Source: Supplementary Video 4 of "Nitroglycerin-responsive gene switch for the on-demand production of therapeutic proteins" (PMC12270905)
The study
The authors build a gene switch from human parts in cultured human HEK-293 cells. Added soluble guanylate cyclase is meant to sense nitric oxide (NO) and make cGMP; added protein kinase G1 is meant to pass the signal through CREB to a synthetic promoter driving a chosen gene.

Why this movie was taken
It is the control channel of a live-imaging set. The same cells were filmed in another movie for TurboGFP, the reporter driven by the synthetic promoter; that channel is not shown here. These cells were treated with DETA NONOate, a chemical that releases NO; a parallel pair of movies used DMSO. Red is the fluorescent protein iRFP670. In the paper's stable line, iRFP670 is carried on the guanylate cyclase construct under its own SV40 promoter; that this exact line was filmed is likely but not stated. Single panel, inverted fluorescence microscope, 10x objective. Printed clock 0 to 42 h, 22 frames, so about 2 h apart. Scale bar 100 µm. The time of drug addition is not stated.

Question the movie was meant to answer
How do the control iRFP670 signal and the cells carrying it behave over time in the presence of the NO donor?

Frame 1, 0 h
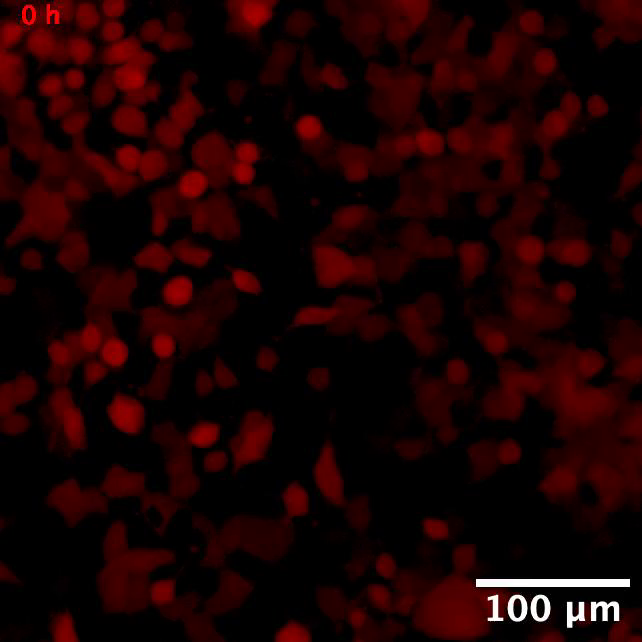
The cells here are HEK-293 cells, probably the engineered line, in which added soluble guanylate cyclase should bind NO at its haem and make cGMP. cGMP would then activate protein kinase G1, which acts through CREB to switch on TurboGFP. This movie does not show that output. It follows iRFP670, probably expressed from its own SV40 promoter and so not expected to need NO. iRFP670 fluoresces only after binding biliverdin, a haem breakdown product, so its level reflects synthesis, cofactor supply, loss and dilution by division. DETA NONOate releases NO slowly, over many hours in culture, so the movie tests whether the cells keep growing and expressing through that exposure.

At 0 h the population already expresses iRFP670, which fills the cell bodies diffusely, as a soluble protein would. The cells form a patchy, subconfluent layer: some are flat and angular, joined in sheets, while others are spindle-shaped or round and about 15–20 µm across. Many round cells are brightest, at least partly because a thicker cell puts more fluorophore in the widefield light path; they could be mitotic, loosely attached or dying. Expression probably also differs between cells. The dark gaps may be bare substrate or hold non-expressing cells. One frame cannot show any NO effect.

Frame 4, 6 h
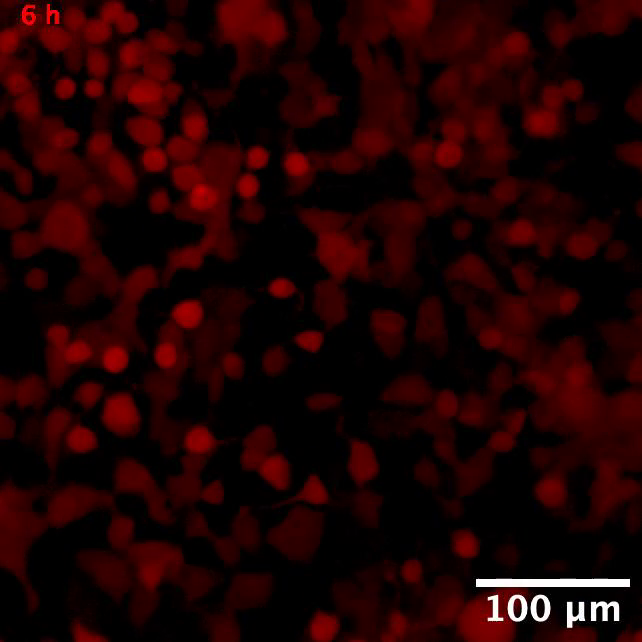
The cells spend these six hours mainly rearranging. Flat cells bordering the open area in the denser part of the layer stretch and slide until they form narrow bridges around it. Nearby, a spindle-shaped cell shortens into a compact body with fine processes and shifts by about 15–20 µm. This probably reflects actin-driven protrusion at one edge and myosin contraction elsewhere, with adhesions remade at each step.

Several bright round cells can be followed throughout and stay round. HEK-293 mitosis usually takes about an hour, so normal division is now an unlikely explanation for these cells, though arrest is possible. Weak attachment, or perching on neighbours, fits better. They keep smooth outlines and their soluble iRFP670, which argues against membrane rupture but does not prove health.

iRFP670 across the field rises slightly, by about 15%, mostly because fluorescent cells cover more of it (about 51% instead of 45%); single cell bodies brighten only a few percent. Cells therefore remain motile and keep the control signal, with no widespread lysis. DMSO-treated cells in the parallel movie also stretch, shorten and round, so this movement need not be a response to NO.

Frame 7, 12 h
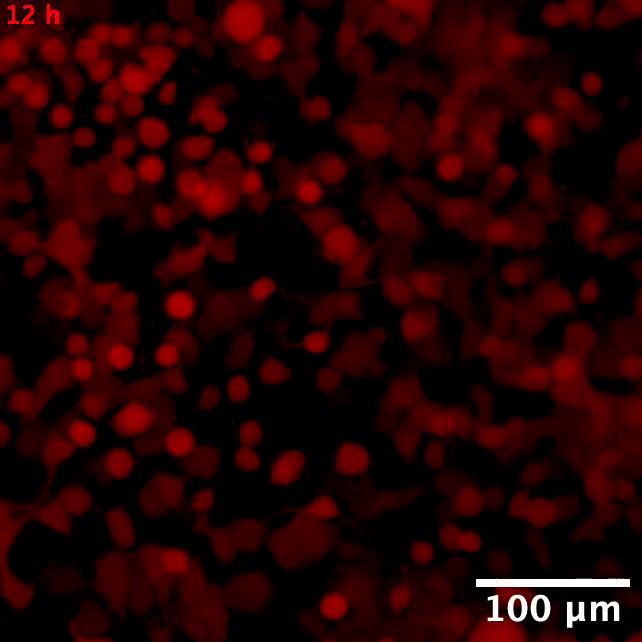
The cells now break some of the bridges they had formed and become more compact. One flat bridge beside the dense cluster narrows by 8 h and separates by 10 h: its upper part draws toward the cluster, while its lower part stays as a small island still attached in the gap. Actomyosin tension probably outpulled the adhesions there.

Cells also round up at different times. One angular cell becomes a smooth sphere by 8 h and is still undivided at 12 h, too long for ordinary mitosis, so weakened adhesion or mitotic arrest fits better. A polygonal cell lower in the layer rounds only between 10 and 12 h and could be entering mitosis. In the same two hours a spindle cell at the right edge of the central clearing withdraws its long process and becomes a sphere. Beside the clearing, an irregular, fairly dim cell looks two-lobed at 8 h and is two small, touching round cells by 10 h. No rounded mitotic stage appears between the two-hourly frames, so division is possible but two overlapping cells are not excluded.

iRFP670 rises across the population: the field signal is about 20% above 6 h and 40% above 0 h, and typical cell bodies are brighter too. One cell that stays round throughout is about 15% brighter than at 0 h, so rounding alone does not explain it; synthesis probably outpaces loss and dilution.

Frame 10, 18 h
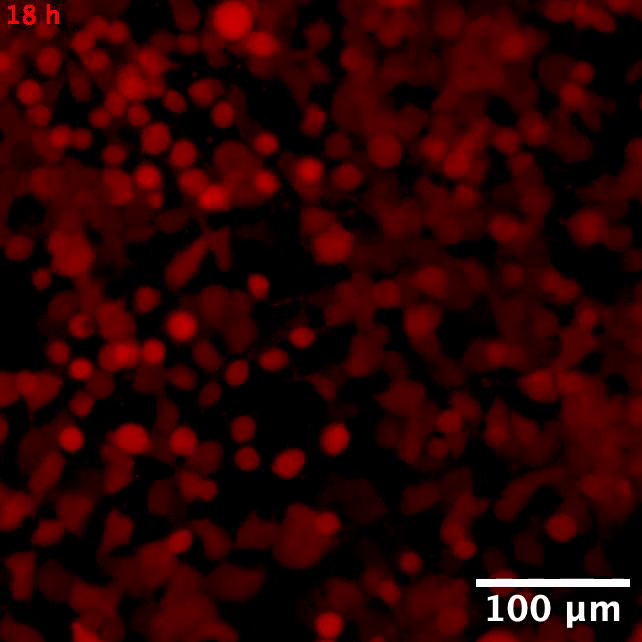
One cell now gives the best evidence of division so far. The polygonal cell that rounded between 10 and 12 h, left of the central clearing, gives way by 14 h to two dimmer, elongated, adjoining cells. Rounding, splitting and respreading within about four hours fits mitosis, though a neighbour could have slid in. The two small cells that may also be daughters have separated slightly by 18 h, to about 20 µm between centres, yet both are still round. HEK-293 daughters normally respread within a couple of hours, so if these are daughters their readhesion is failing; two weakly attached, unrelated cells remain possible.

Near the clearing's lower edge, a spindle cell retracts its long process by 14 h and becomes a rounded body against a large flat cell or cluster. A left-hand cell shows an iRFP670-poor centre with a fluorescent rim by 14 h and keeps it to 18 h, perhaps a vacuole or an engulfed, non-expressing cell.

The layer keeps filling: fluorescent cells cover about 64% of the field, up from 58%, and the field's iRFP670 rises by nearly a fifth over this interval. The larger clearing still stays open because many cells at its border remain compact. Many bright round cells persist, so widespread lysis is absent.

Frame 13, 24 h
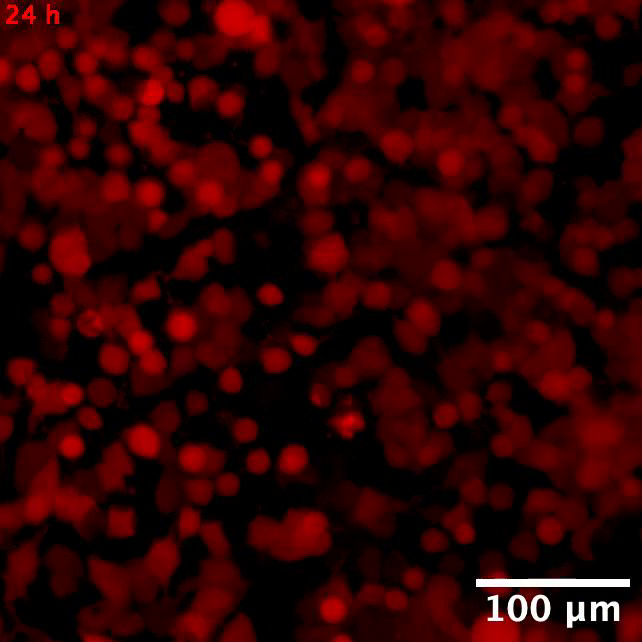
A few cells now show damage that goes beyond rounding. The cell at the right edge of the central clearing that changed from a spindle to a sphere by 12 h loses its smooth outline by 20 h, stretches into lobes by 22 h and is a cluster of bright knobs by 24 h. This resembles apoptotic blebbing or fragmentation, in which caspase-activated myosin contraction drives blebbing while membrane-bound pieces retain cytoplasm. The persisting iRFP670 in the lobes fits that better than sudden lysis, though no death marker confirms it. This cell stayed round for about eight hours first, so its rounding was probably loss of adhesion or mitotic arrest, not normal division.

The left-hand cell with the dark inclusion becomes mottled as well as ring-like, but it does not dim: its rim brightens slightly between 18 and 24 h. That fits a living cell wrapped around a vacuole or an engulfed body better than progressive leakage. The two possible daughters remain round and apart, so respreading has still not occurred.

Several flat cells in the lower left also become more compact, while iRFP670 over the whole field climbs a further 12%. Damage is therefore local. NO stress, phototoxicity and ordinary culture loss all remain possible causes.

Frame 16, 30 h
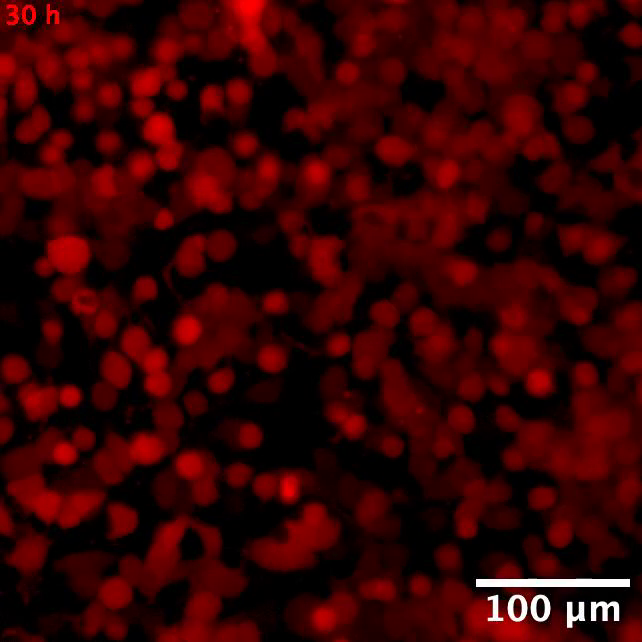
Damage spreads to a second cell, while healthier neighbours still migrate and adhere. The bright round cell at the lower edge of the central clearing becomes lobed by 26 h, then shrinks by 30 h into a small, intensely fluorescent body. Loss of water and volume, as in apoptosis, would concentrate its retained iRFP670; thickness or focus could add to this, so the brightening need not mean more synthesis. The earlier fragmenting cell sheds small knobs by 26 h, and by 30 h mainly two rounded bodies remain there, one or both of which could be neighbours. The small pieces have probably detached, dispersed or been taken up. The ring-like cell persists around its iRFP670-poor centre without dimming, which argues against lysis.

Other cells keep working cytoskeletons: a spindle cell in the central clearing moves a little over 20 µm toward the denser sheet and rounds up, trailing a thin retraction fibre, and lower-left cells join into an arch around a gap.

iRFP670 continues to rise, by about 10% across the field over these six hours and to about twice the 0 h signal. The large round cell at the left brightens by about 20% without shrinking, which suggests net accumulation of iRFP670, although added height could contribute. Loss remains local and its cause unresolved.

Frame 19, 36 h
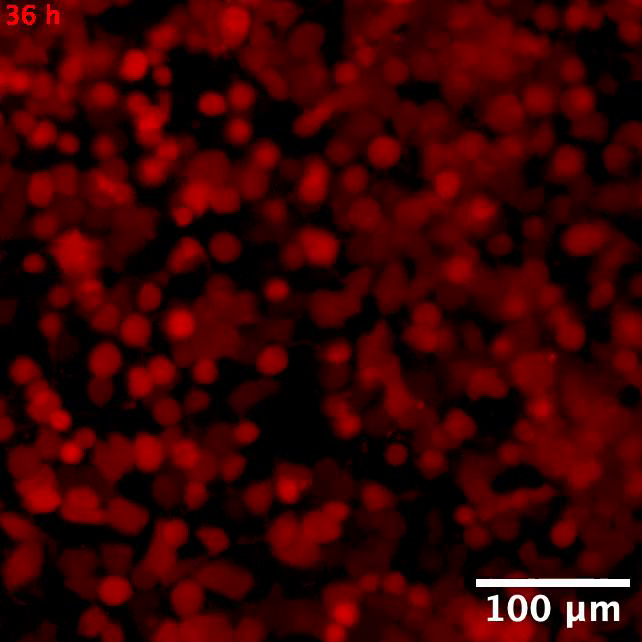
Some cells now recover spread shape while cell contacts keep breaking elsewhere. The large, smooth round cell at the left becomes angular by 32 h and irregular by 36 h. Its central signal falls by about an eighth while its bright area grows by about a tenth, which fits renewed adhesion and flattening: similar iRFP670 spread through a thinner, wider body. Long rounding was therefore not a one-way step to death here.

In the open area beside the dense cluster, the small island cell left when the bridge broke changes shape again. It is two-lobed at 32 h, tapers upward by 34 h and extends a fine process on another side by 36 h, so it is probably repolarising. The spindle cell that rounded up in the central clearing behaves differently: it stays round and keeps its thin fibre, so it has not respread.

The ring-like cell's dark centre becomes hard to see by 36 h as the large left-hand cell spreads against it, so overlap is a likelier cause than emptying. The condensed cell below the clearing dims by about a fifth, perhaps through iRFP670 leakage, dispersal or a focus change.

Contraction continues too: the lower-left arch breaks, and small gaps shift within the right-hand sheet, although the dark area there shrinks overall. Field-wide iRFP670 rises by a further 8%.

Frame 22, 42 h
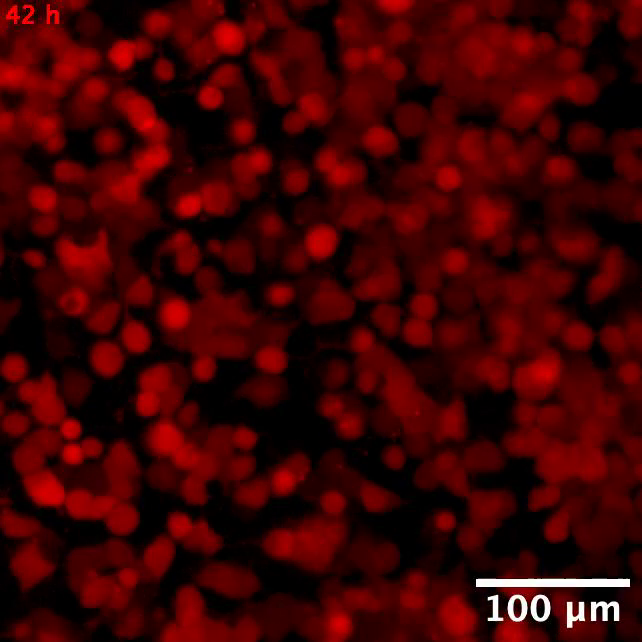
The large left-hand cell now completes its recovery of a spread shape. From 38 h it pulls into two sharp upper corners with a concave edge between them, and it holds this shape to 42 h. Such arcs usually form where actomyosin pulls inward between fixed adhesions, so this cell has probably regained firm anchorage. Its ring-like neighbour shows its iRFP670-poor centre clearly from 38 h, with a bright fluorescent rim, so it has kept the inclusion and its cytoplasmic signal for more than a day.

Above the large flat central cell group, a bright cell is elongated at 40 h but a smooth sphere by 42 h, which could be mitotic entry or lost adhesion. Dim, flat cells extend into the lower central clearing, narrowing it without closing it.

iRFP670 ends higher, not merely maintained: the field signal is about 2.4 times that at 0 h, and fluorescent cells cover about 77% of the field instead of 45%. A cell that stays round throughout is about 40% brighter, so the rise includes more signal per cell as well as a fuller layer. Continued synthesis and adequate biliverdin must exceed loss and dilution, unless the illumination drifted. This control therefore supports continued expression capacity but is not constant, and by itself says nothing about NO-driven TurboGFP.

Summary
In the designed circuit, NO activates soluble guanylate cyclase, cGMP activates protein kinase G1, and CREB drives TurboGFP. This movie follows only iRFP670, probably made from a separate SV40 promoter and fluorescent once it binds biliverdin. At 0 h the expressing cells form a patchy, subconfluent layer. They then stretch, form bridges and break them (6–12 h), and many stay round for hours. One cell rounds and probably divides between 10 and 14 h. Another, round since 12 h, fragments at 20–24 h, and a third condenses by 30 h, but a large round cell regains an angular, anchored shape between 32 and 42 h.

iRFP670 rises steadily throughout. The field signal grows about 2.4-fold, and the area covered by fluorescent cells rises from about 45% to 77%, although brightening itself brings dim cells into view. Typical cell bodies brighten about 1.5- to 1.75-fold, depending on how surrounding glow is treated, and one isolated cell that stays round throughout brightens by about 40%. The rise is therefore not only crowding or changing shape. Proliferation and migration probably help fill the layer, but overlapping cells prevent a reliable count.

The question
Through 42 h with the NO donor, cells carrying iRFP670 persist, remain motile and cover more of the field, and their signal increases. Visible damage is confined to a few cells, with no widespread lysis. The parallel DMSO movie behaves similarly: its field signal rises about 1.9-fold and its cell bodies brighten by nearly the same factor. Its cells also round for hours, and at least one fragments. Brightening, rounding and scattered death therefore need not be caused by NO. Coverage increases more with the donor (the DMSO field goes from about 37% to 55%), but it started denser, and one field per condition cannot show an effect. Both movies could share an illumination drift, and widefield intensity mixes expression with thickness and overlap.

The companion movie of these same cells shows what this control is for: TurboGFP is almost absent until about 12 h, then appears in a growing minority, roughly 50 bright regions by 42 h. The DMSO companion shows almost none. iRFP670 is already present in most cells and rises similarly in both conditions, so its change does not explain that difference. The control is not constant, however, so TurboGFP is best normalised to it cell by cell.

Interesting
First, why does iRFP670 brighten? NO and related stress can raise heme oxygenase-1 expression, but NO donors also inhibit the enzyme directly in microsomes (PMC529254), and adding heme oxygenase brightened near-infrared proteins by less than 25% in HeLa cells (PMC10511041). The similar rise in DMSO makes an NO-driven biliverdin effect unlikely as the main cause. Continued accumulation of a stable protein is more likely. Added biliverdin and a biliverdin-independent reporter would separate protein level from cofactor supply.

Second, one left-hand cell carries an iRFP670-poor centre from 14 to 42 h and brightens rather than fades. It could hold a vacuole or an engulfed, non-expressing cell. A similar ring-shaped cell appears with DMSO, so it is probably not specific to NO. Confocal imaging with membrane, nuclear and lysosomal dyes would identify it.

Third, prolonged rounding can reverse: the large left-hand cell is smooth at 24 h and spread at 42 h. In the companion movie it is one of the strongest TurboGFP cells, switching on from about 14 h and near its brightest before it respreads. NO can inhibit RhoA in platelets (PMC5813033) but activates it through protein kinase G in keratinocytes (PMC4370851), so the pathway might alter adhesion in either direction. Yet a nearby strong TurboGFP cell stays round to 42 h, so responding does not predict spreading here. Comparing many responding and non-responding cells, with protein kinase G inhibition and actin and paxillin reporters, would test it.

